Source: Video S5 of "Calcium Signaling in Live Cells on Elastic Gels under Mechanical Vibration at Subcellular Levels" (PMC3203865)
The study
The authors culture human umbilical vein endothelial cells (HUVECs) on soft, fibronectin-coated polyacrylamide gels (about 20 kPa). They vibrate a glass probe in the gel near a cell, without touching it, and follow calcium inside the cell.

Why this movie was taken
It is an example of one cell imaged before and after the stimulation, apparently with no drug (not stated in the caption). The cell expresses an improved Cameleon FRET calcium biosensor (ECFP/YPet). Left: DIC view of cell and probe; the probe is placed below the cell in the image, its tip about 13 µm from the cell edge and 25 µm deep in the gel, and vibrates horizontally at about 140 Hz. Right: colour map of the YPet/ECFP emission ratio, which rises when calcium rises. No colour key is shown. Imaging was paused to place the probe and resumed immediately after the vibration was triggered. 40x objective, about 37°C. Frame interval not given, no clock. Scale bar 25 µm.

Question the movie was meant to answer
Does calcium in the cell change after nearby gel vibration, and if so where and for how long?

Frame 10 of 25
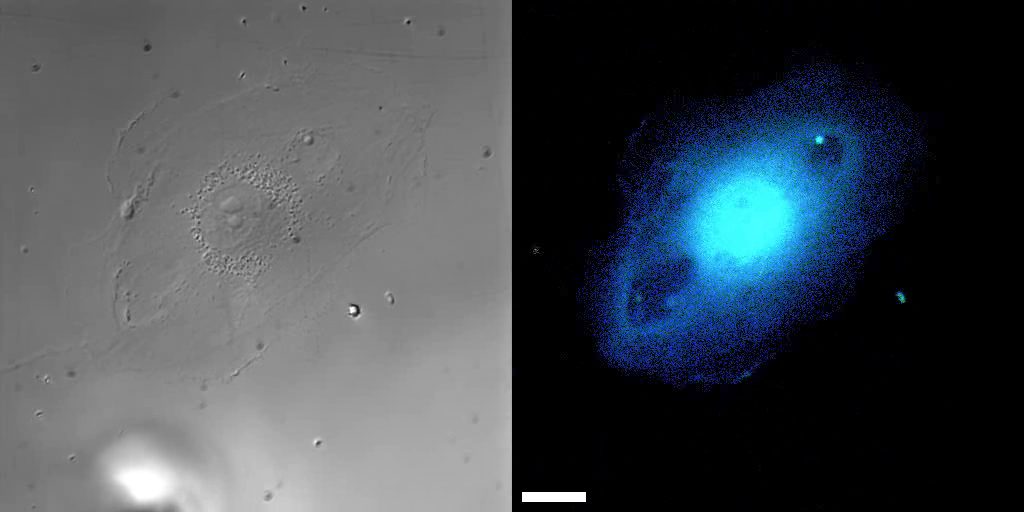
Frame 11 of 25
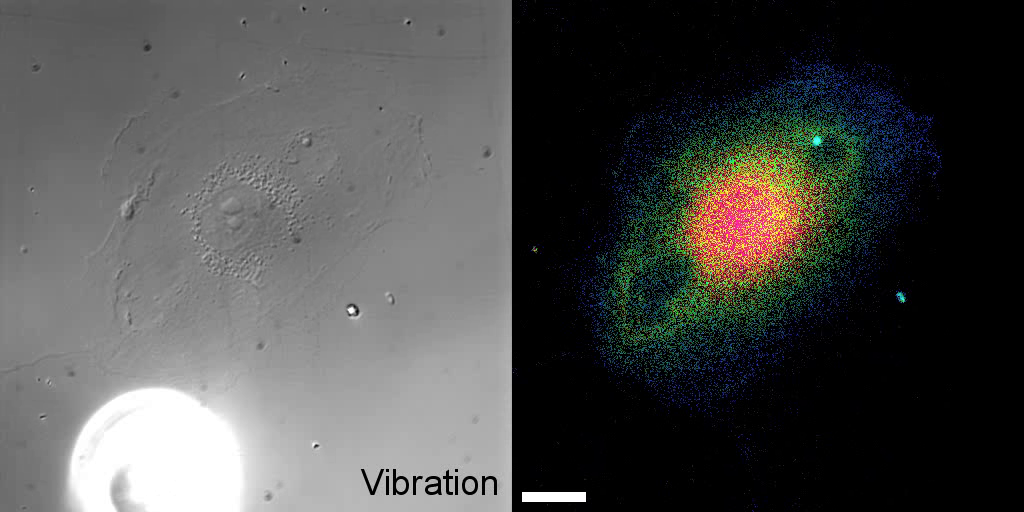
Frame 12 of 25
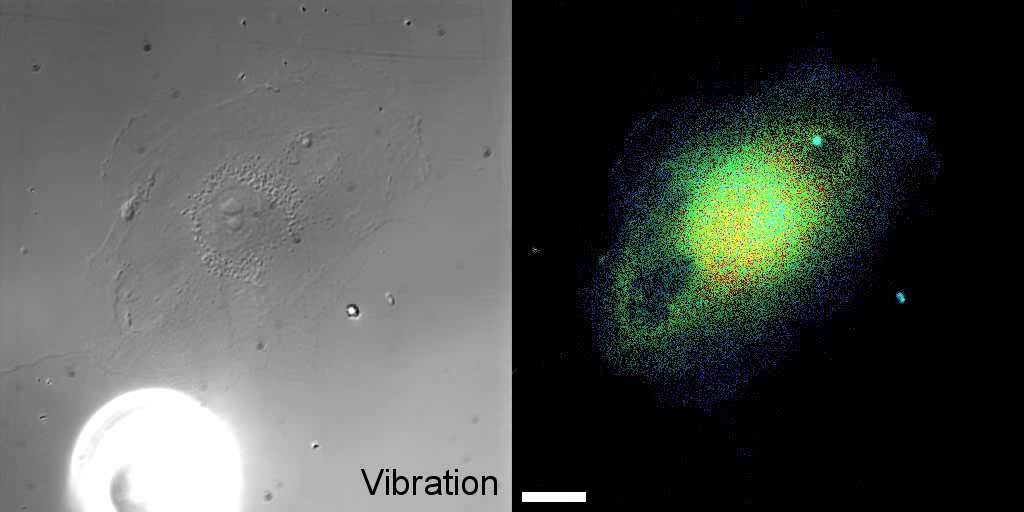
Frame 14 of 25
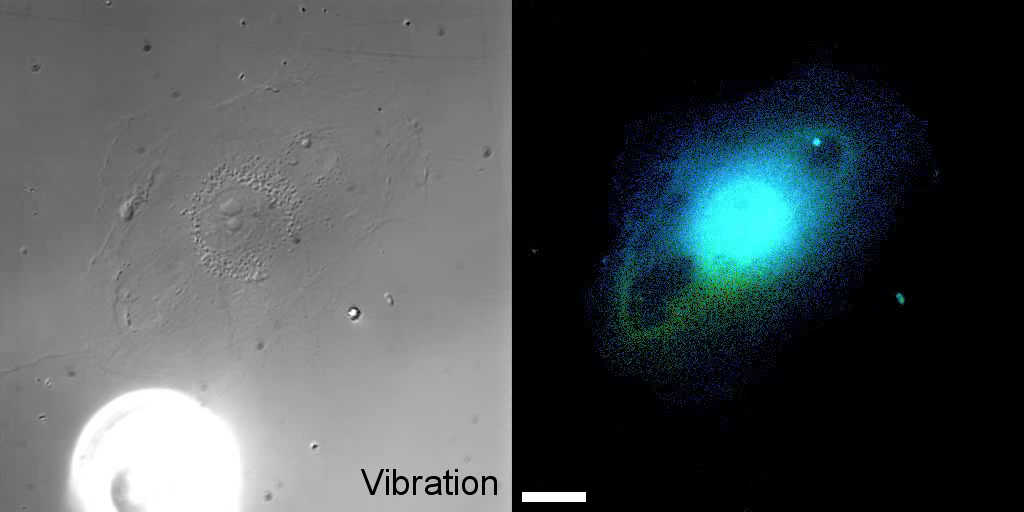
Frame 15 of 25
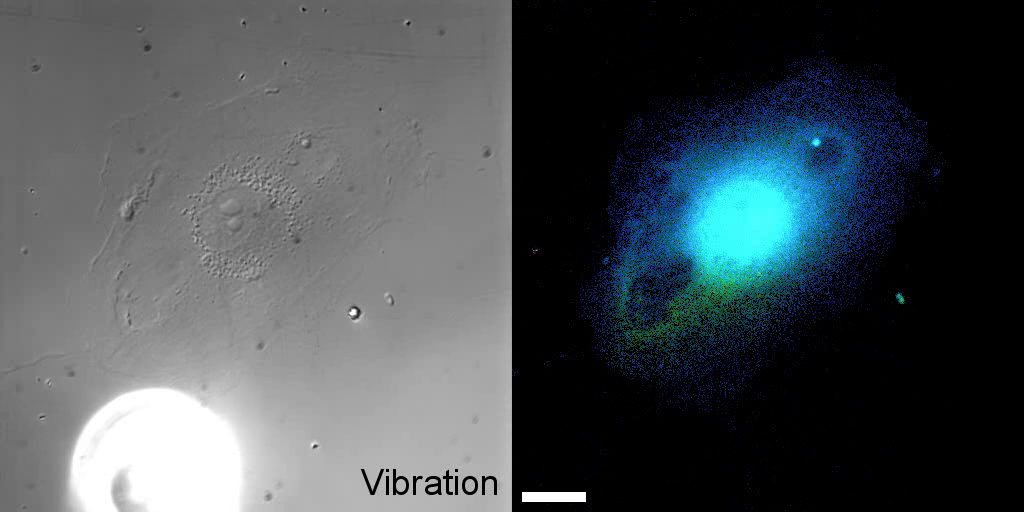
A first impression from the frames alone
The centre-to-surround ratio gradient reverses within about two frames: the nuclear region leads at frame 11 but is below its surround at frame 13. Seen: at frame 11 the Cameleon's ratio is highest over the nuclear region. By frame 13 that centre has dropped most of the way to its resting hue, while the cytoplasm around it keeps scattered high-ratio pixels, most on the probe-facing side and some toward the smaller oval. Established: nuclear calcium usually drains through nuclear pores and tends to lag the cytosol, so a centre that clears first is unexpected. Brightness-dependent hue alone does not explain it, because at rest the brighter centre reads higher, not lower. Inference: the high central peak may include perinuclear ER release above or below the nucleus that shut off early, while entry or ER release continued around it. Noise where sensor is sparser, or saturation in the centre, could contribute.

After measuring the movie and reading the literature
Calcium signal clears last beside the vibrating probe
In one cell, calcium after nearby vibration was highest over the nucleus and then faded last in the cytoplasm facing the probe; the nucleus appearing to drop below the rest of its surroundings is what overexposed display colours would give, and the paper's own graph already shows the slow probe side.

This rests on one cell and one vibration, and the deciding test, raw two-channel ratios for nucleus and cytoplasm, cannot be run from the movie.

The first reader saw the calcium ratio peak over the nucleus at frame 11, then fall below its surround by frame 13, and suspected a short perinuclear calcium release.

The peak is clear. Mean hue is red at the core (2 degrees) and yellow-green 20-30 pixels outside it (53). Display clipping cannot make this: clipped ring colours predict 33-53, not 3, in 4 of 4 sectors. The paper plots it too, about 6.1 for Middle against about 3.5 elsewhere.

The reversal is mostly a display effect. Brightness is coded as intensity and the nucleus is overexposed: all core pixels at rest and 83% at frame 13, while the ring is nearly unclipped. Saturated blue and saturated green both become cyan, so clipping makes a resting nucleus look higher than its surround and a mildly raised nucleus look lower. The reader's reason for excluding brightness therefore fails. When I brightened and clipped the ring's own colours at frame 13, 3 of 4 sectors predicted 162-178, around the observed core of 169. Only the probe-facing sector (122) stayed truly above the nucleus. At frame 12 no difference is needed.

What remains is slow recovery on the probe side. Three of 12 sectors, all facing the probe, come near rest only at frames 22-25; seven others do so by 15-17. Fig. 2A already shows this as the Closer trace, which crosses Middle and decays slowest; Middle does not visibly fall below Farther. The text does not remark on it.

Several measurements speak against a tidy account. Away from the probe a small centre-low gradient persists at frame 13 in unclipped pixels and in blue/red, so a slight true nuclear undershoot is not excluded. The lower-left cytoplasm also rose spontaneously at frame 5, before vibration, so the slow side may be intrinsically active. Video S6 gives no nuclear lead (0 of 1) and only a weak probe-side lag, confounded by a much larger peak there.

Cause is untested. Strain is largest near the probe and the vibration lasts about 0.1 s, so longer entry, the probe left in the gel, or local activity could each hold calcium up. Perinuclear ER release was not examined: this is widefield imaging with no compartment marker. Nor is a nuclear lag a firm expectation: heart cells show it on a sub-second scale, hippocampal neurons do not, and these frames are about 8-20 s apart by the plot.

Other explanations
1. True fall of the nucleus below all its surround. For: raw hue order; residual gradient in blue/red and unclipped pixels. Against: clipping predicts the core colour from 3 of 4 sectors; Fig. 2A Middle stays at or above Farther. About 12%.
2. Perinuclear ER release that shuts off early. For: widefield imaging, paper's ER and PLC dependence in other cells. Against: nothing tests it here; no ER marker, section or drug in this cell. About 10% as a contributor.
3. Noise in dim cytoplasm alone. For: wide scatter; probe-facing ring somewhat dimmer. Against: the sector at 30 degrees is as dim (green 132) with 1.0% near-red pixels versus 13.0% at 90 degrees (green 149), and mean hues lag too. About 5%.
4. Nuclear peak exaggerated because thin, dim cytoplasm reads falsely low. For: dim regions give ratio artefacts (PMC8418531). Against: Fig. 2A is background-subtracted; clipping does not produce the peak. About 25% as a contributor.
5. The lower-left side is a spontaneously active zone, so the lag is not due to the probe. For: frame 5 event; S6 also has spontaneous local rises. Against: the slowest sectors face the probe. About 25% as a contributor; n = 1 cannot separate it.

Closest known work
Nearest: PMC3203865 itself (opened). Same cell; Fig. 2A plots the Middle/Closer crossing and the slow Closer decay. It does not separate nucleus from cytoplasm. Left as new: only an unproven small nuclear deficit away from the probe.
PMC1950097 (passages opened): hippocampal neurons, uncaging; no difference of nuclear and cytoplasmic signals in decay, no measurable delay at the envelope. A nuclear lag is not universal.
PMC6373492 (passages opened): heart cells; nuclear transients delayed and slower (tau 773 vs 416 ms), on a scale that frames about 8-20 s apart cannot resolve.
PMC8418531 (passages opened): false ratio gradients in dim cell regions; a different mechanism from display clipping.
PMC4337650 (not opened, search entry only): mechanically induced plasma-membrane and ER calcium signals in human MSCs.

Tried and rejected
Plain core-versus-ring hue: rejected, core clipped. Unclipped pixels at matched brightness: few and selected in the core; they still show a small outward rise (against me). Blue/red as a clip-resistant measure: noise-sensitive, also leans against me. Probe-side activity only after vibration: rejected, a frame 5 rise precedes it. S6 as a clean repeat of the probe-side lag: rejected, its amplitude differs too much between sides. Absolute ratio decoding: not attempted, no key in the movie. A check returned nothing and was rerun as a check. Literature searches found no rapid nuclear clearance in endothelial cells in titles or openings.

